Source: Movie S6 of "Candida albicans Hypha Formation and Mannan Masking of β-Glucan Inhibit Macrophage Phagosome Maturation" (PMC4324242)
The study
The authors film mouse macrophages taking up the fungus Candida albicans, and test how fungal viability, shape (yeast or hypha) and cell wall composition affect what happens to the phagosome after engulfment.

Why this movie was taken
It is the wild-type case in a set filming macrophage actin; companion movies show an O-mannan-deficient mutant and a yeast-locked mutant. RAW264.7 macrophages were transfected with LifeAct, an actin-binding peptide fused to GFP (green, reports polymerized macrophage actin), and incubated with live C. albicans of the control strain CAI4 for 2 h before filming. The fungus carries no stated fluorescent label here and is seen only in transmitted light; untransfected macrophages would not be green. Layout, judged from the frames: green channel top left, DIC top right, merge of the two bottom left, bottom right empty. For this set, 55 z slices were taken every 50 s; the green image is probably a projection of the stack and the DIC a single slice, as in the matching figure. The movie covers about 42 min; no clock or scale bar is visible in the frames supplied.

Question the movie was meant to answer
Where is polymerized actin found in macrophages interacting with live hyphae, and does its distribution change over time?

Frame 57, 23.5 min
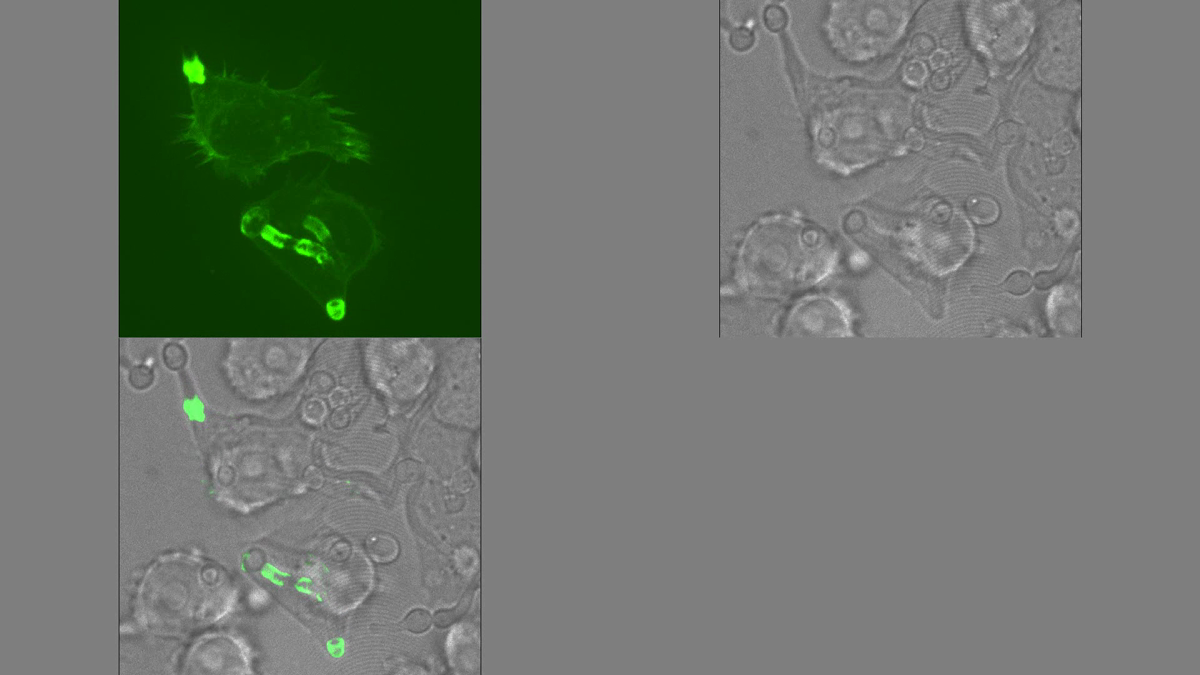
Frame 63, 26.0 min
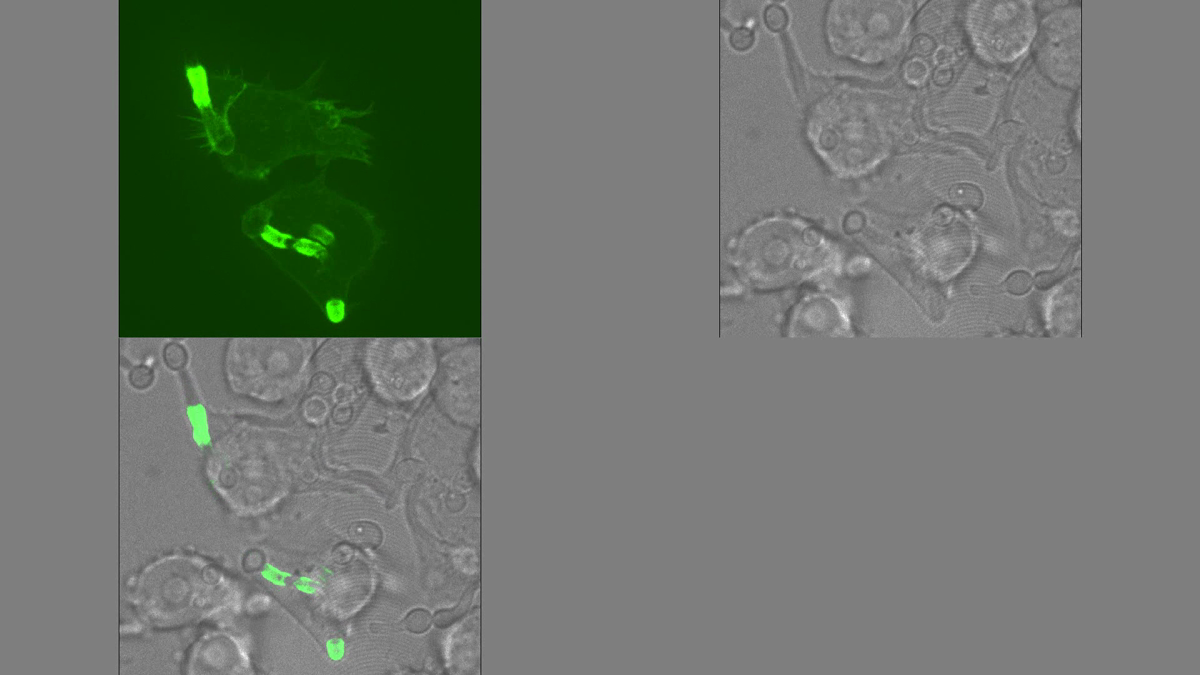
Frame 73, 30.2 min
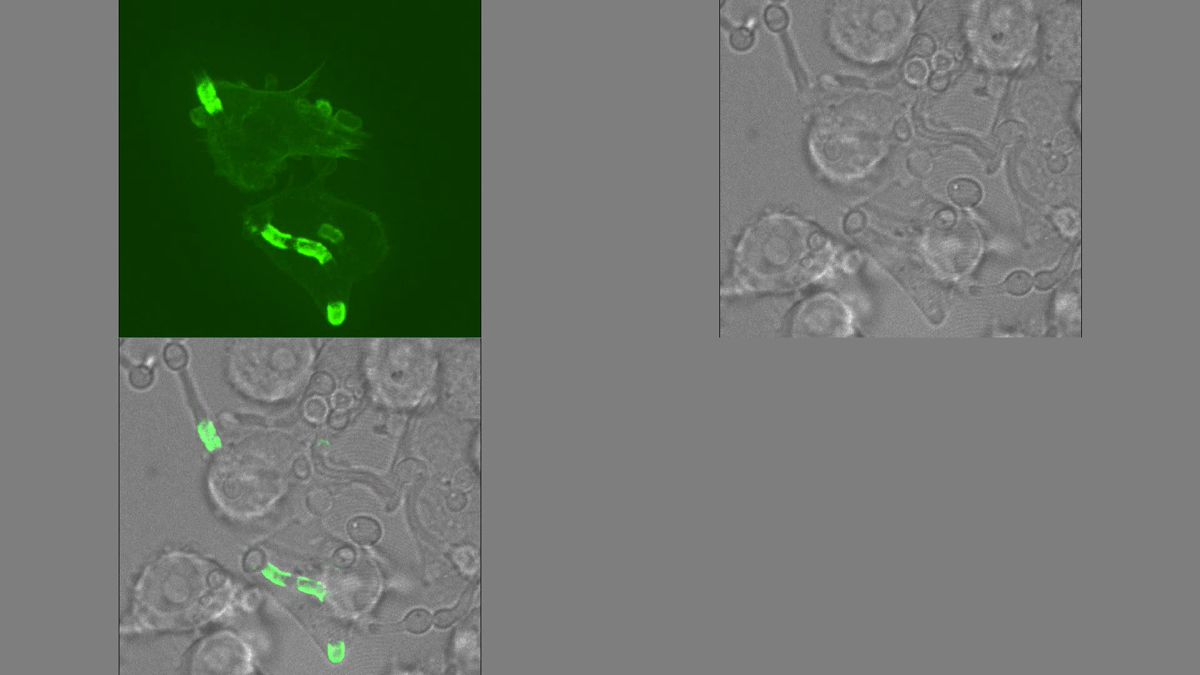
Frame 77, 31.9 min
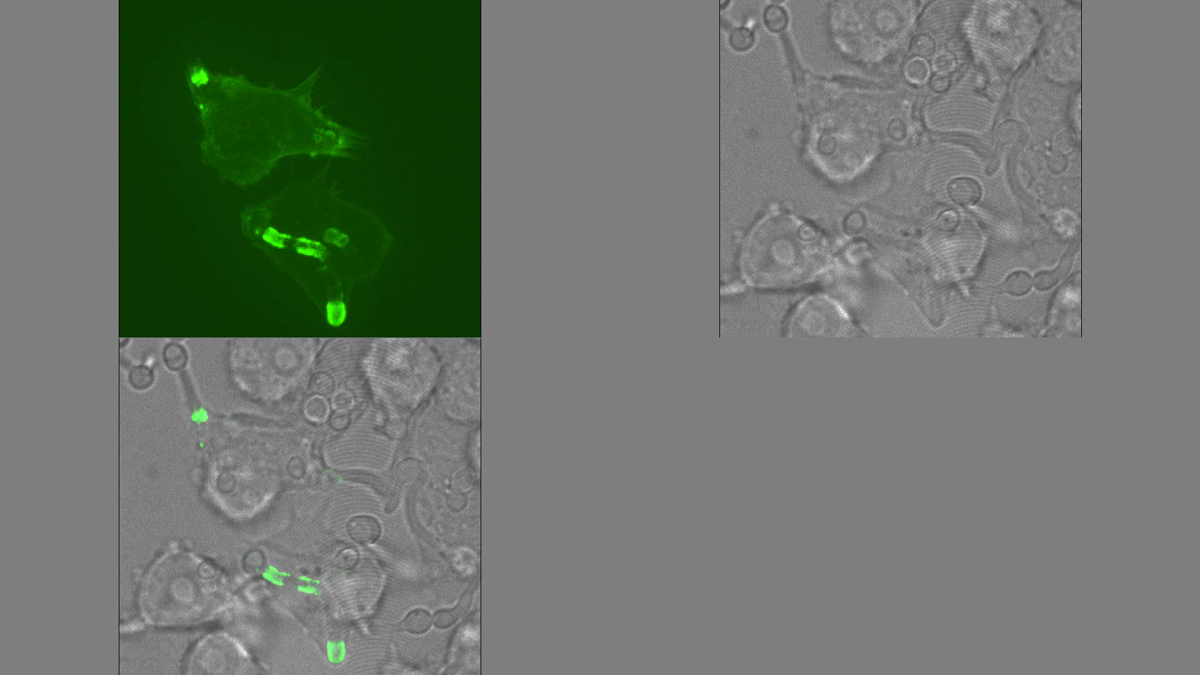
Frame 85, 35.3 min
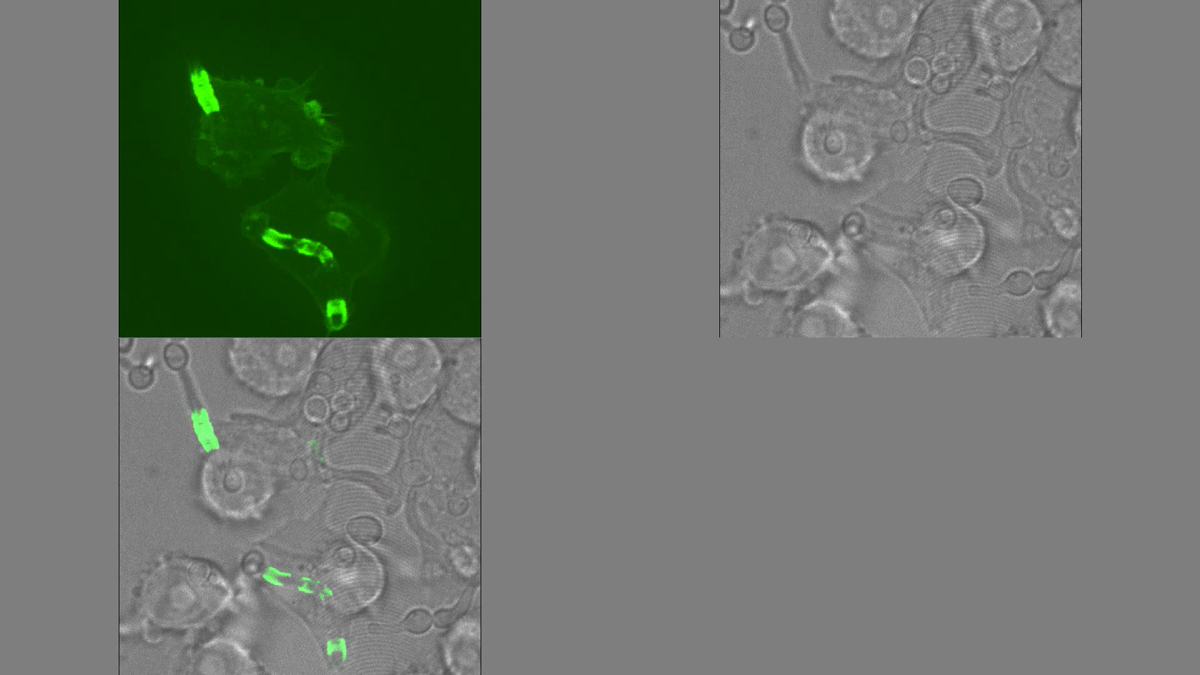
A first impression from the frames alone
Actin collar on one stalled hypha repeatedly collapses and regrows inward from its outer rim. The frames show a dense collar reduced to a compact outer knot at about 23.5, 31.9, 37.8 and 42.0 min. Loss takes one or two stacks. After each of the first three collapses, the knot lengthens into the cell over about 3 min. Phagocytic actin normally assembles once and is shed at sealing, and neck cuffs on long targets are usually described as stable. Inference: the entry rim keeps a nucleation site while a delayed inhibitor, exhausted actin supply or contractile break clears the inner shaft, giving relaxation-type cycling. The shortening intervals are suggestive only, because there are few cycles in one cell.

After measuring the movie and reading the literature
Actin collar on hypha grows inward, then collapses
In one filmed macrophage, the dense actin collar gripping a half-swallowed fungal filament lost its inner part abruptly five times in 42 minutes and grew back inward between losses; why it does so is untested.

A macrophage that cannot finish swallowing a long Candida filament holds it with a collar of actin. In Movie S6 the upper LifeAct cell does this to a hypha whose mother yeast stays outside. The first reader saw the collar repeatedly collapse and regrow inward. That is largely right, for one collar in one cell.

The key limits come first. Raw z stacks, a second actin reporter and photobleaching are unavailable, so no mechanism can be tested, and the collar is saturated on display.

The file contains 51 real stacks. Measured from the static yeast, the inner collar end drops abruptly five times, at 15.8, 22.5-23.3, 31.7, 37.5 and 41.7 min, by about 22-34 px, roughly 4-6 µm. Only three drops remove 40% of the bright area in one stack. The collar grows inward after the first four, slowly once and at about 1.3-1.6 µm/min three times. Kymographs show the sawtooth. The outer knot is not permanent: between 27.5 and 30.8 min the collar eroded from its outer end, and a new knot formed outside the remnant.

Does actin really disassemble? Body pixels away from the collar brighten when it shrinks (r = -0.49), and the neighbouring cell does not respond (r = 0.06). The rise occurs in five of five drops but is unusually large in only three, and the far part of the body shows no relation (r = -0.16, p = 0.25). This favours real local disassembly over a focus or display error; it does not prove label returning to the whole cell.

Abrupt loss is not unique to this site. The lower cell's exit cup has four such steps, at other times, while its internal tubes have none. No sawtooth was found in either other LifeAct movie: mutant hyphae in S7 show moving bands with an entry knot of undecided stability, and S8 has no comparable cuff.

The cause is open: a rim oscillator, inward peristalsis, or retraction and blebbing of the cell, visible from about 23 min, though one drop precedes it. The yeast is not pulled in; the collar recedes about 5 µm from it.

The source paper names this cuff and reports peristaltic wave-like cuff dynamics. Its figure stops at 15 min; Figs 6, S1 and S2 add no dynamics. A later study calls such cuffs stable for 90 min. Sudden actin loss at an arrested cup is known in Dictyostelium. The most relevant older Candida paper could not be read.

Verdict: a real, modest new instance of known cuff dynamics.

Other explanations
R1 Inner collar leaves the imaged volume: about 10%. Against: reciprocal rise in the same cell, not the neighbour; repeated drops from different inner positions. For: raw stacks unavailable; far-body pixels do not respond, so label return is not proven for the whole cell.
R2 Focus, bleaching, display or encoding artefact: about 3%. Against: constant background, regular frame pairs, neighbour not co-varying. Bleaching does not rise and fall.
R3 Cell-body retraction and blebbing triggers each loss: about 35% as trigger, compatible with real turnover. For: rounding from about 23 min, blebs at about 29-31 min with the outer-end loss. Against: the 15.8 min drop precedes it; I saw no matching bleb in DIC at 37.5 or 41.7 min (by eye, not measured).
R4 Peristaltic inward waves, as the authors say: about 35% as the better description. For: detached bands at frames 55 and 89, inward growth. Against: the shaft usually fills from the outer part rather than a discrete band travelling; yeast not drawn in.
R5 Self-organised rim oscillator: about 30%, by analogy only. R3-R5 overlap and concern mechanism.

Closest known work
NEAREST: PMC4324242 (source, opened, passages read): same movie and cuff, peristaltic wave-like dynamics stated. Left as new: the measured sawtooth (five abrupt inner losses, inward regrowth), one loss from the outer end, and the partial reciprocal body signal.
PMC5897098 (Maxson 2018, passages read): same geometry, LifeAct cuff in RAW-Dectin1 cells 'remarkably stable, lasting for at least 90 min without contracting'; turnover seen with latrunculin; no spontaneous collapse described in what I read. Different cell line and imaging interval may matter (inference).
PMC3694848 (passages read): cuffs with BTK, Vav1, PI(3,4,5)P3; no cycling found in passages.
PMC3022777 (passages read): Dictyostelium cup arrests at a yeast neck, actin suddenly disassembles, cup moves on; short particle.
PMC12111861 (review, passages read): macrophage actin rings in flat frustrated phagocytosis oscillate at 166 s.
PMC8053999 (passages read): dynamic actin rings on hyphae linked to folding.
NOT READABLE: Heinsbroek 2009, PMC3005358, on actin and phosphoinositides at fully formed Candida phagosomes; the main unread lead.

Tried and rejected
Correlation with a moving mask (-0.76 to -0.78) rejected: former collar pixels enter the mask; fixed mask gives -0.49. A lower-cell box in a check was contaminated and dropped.
Whole-cell pool release: narrowed. Far-body r = -0.16 (p = 0.25); two of five far changes are negative.
Uniqueness of abrupt loss to this collar: rejected. The lower cell's exit cup also loses at least 40% in one stack four times (3.3, 5.0, 17.5, 35.8 min) and reappears after the early two; the lower tubes never do. None of the four coincides with an upper drop. My earlier statement that the lower cell showed no match holds for timing only.
S7 entry knot: a kymograph suggests it persists about 12 stacks, but thresholded area flickers 0-26 px, so its stability is undecided.
Regression regrowth slopes (2.4-8.9 px/min) vary with window; the lowest belongs to the first regrowth. Strict period and shortening rejected.

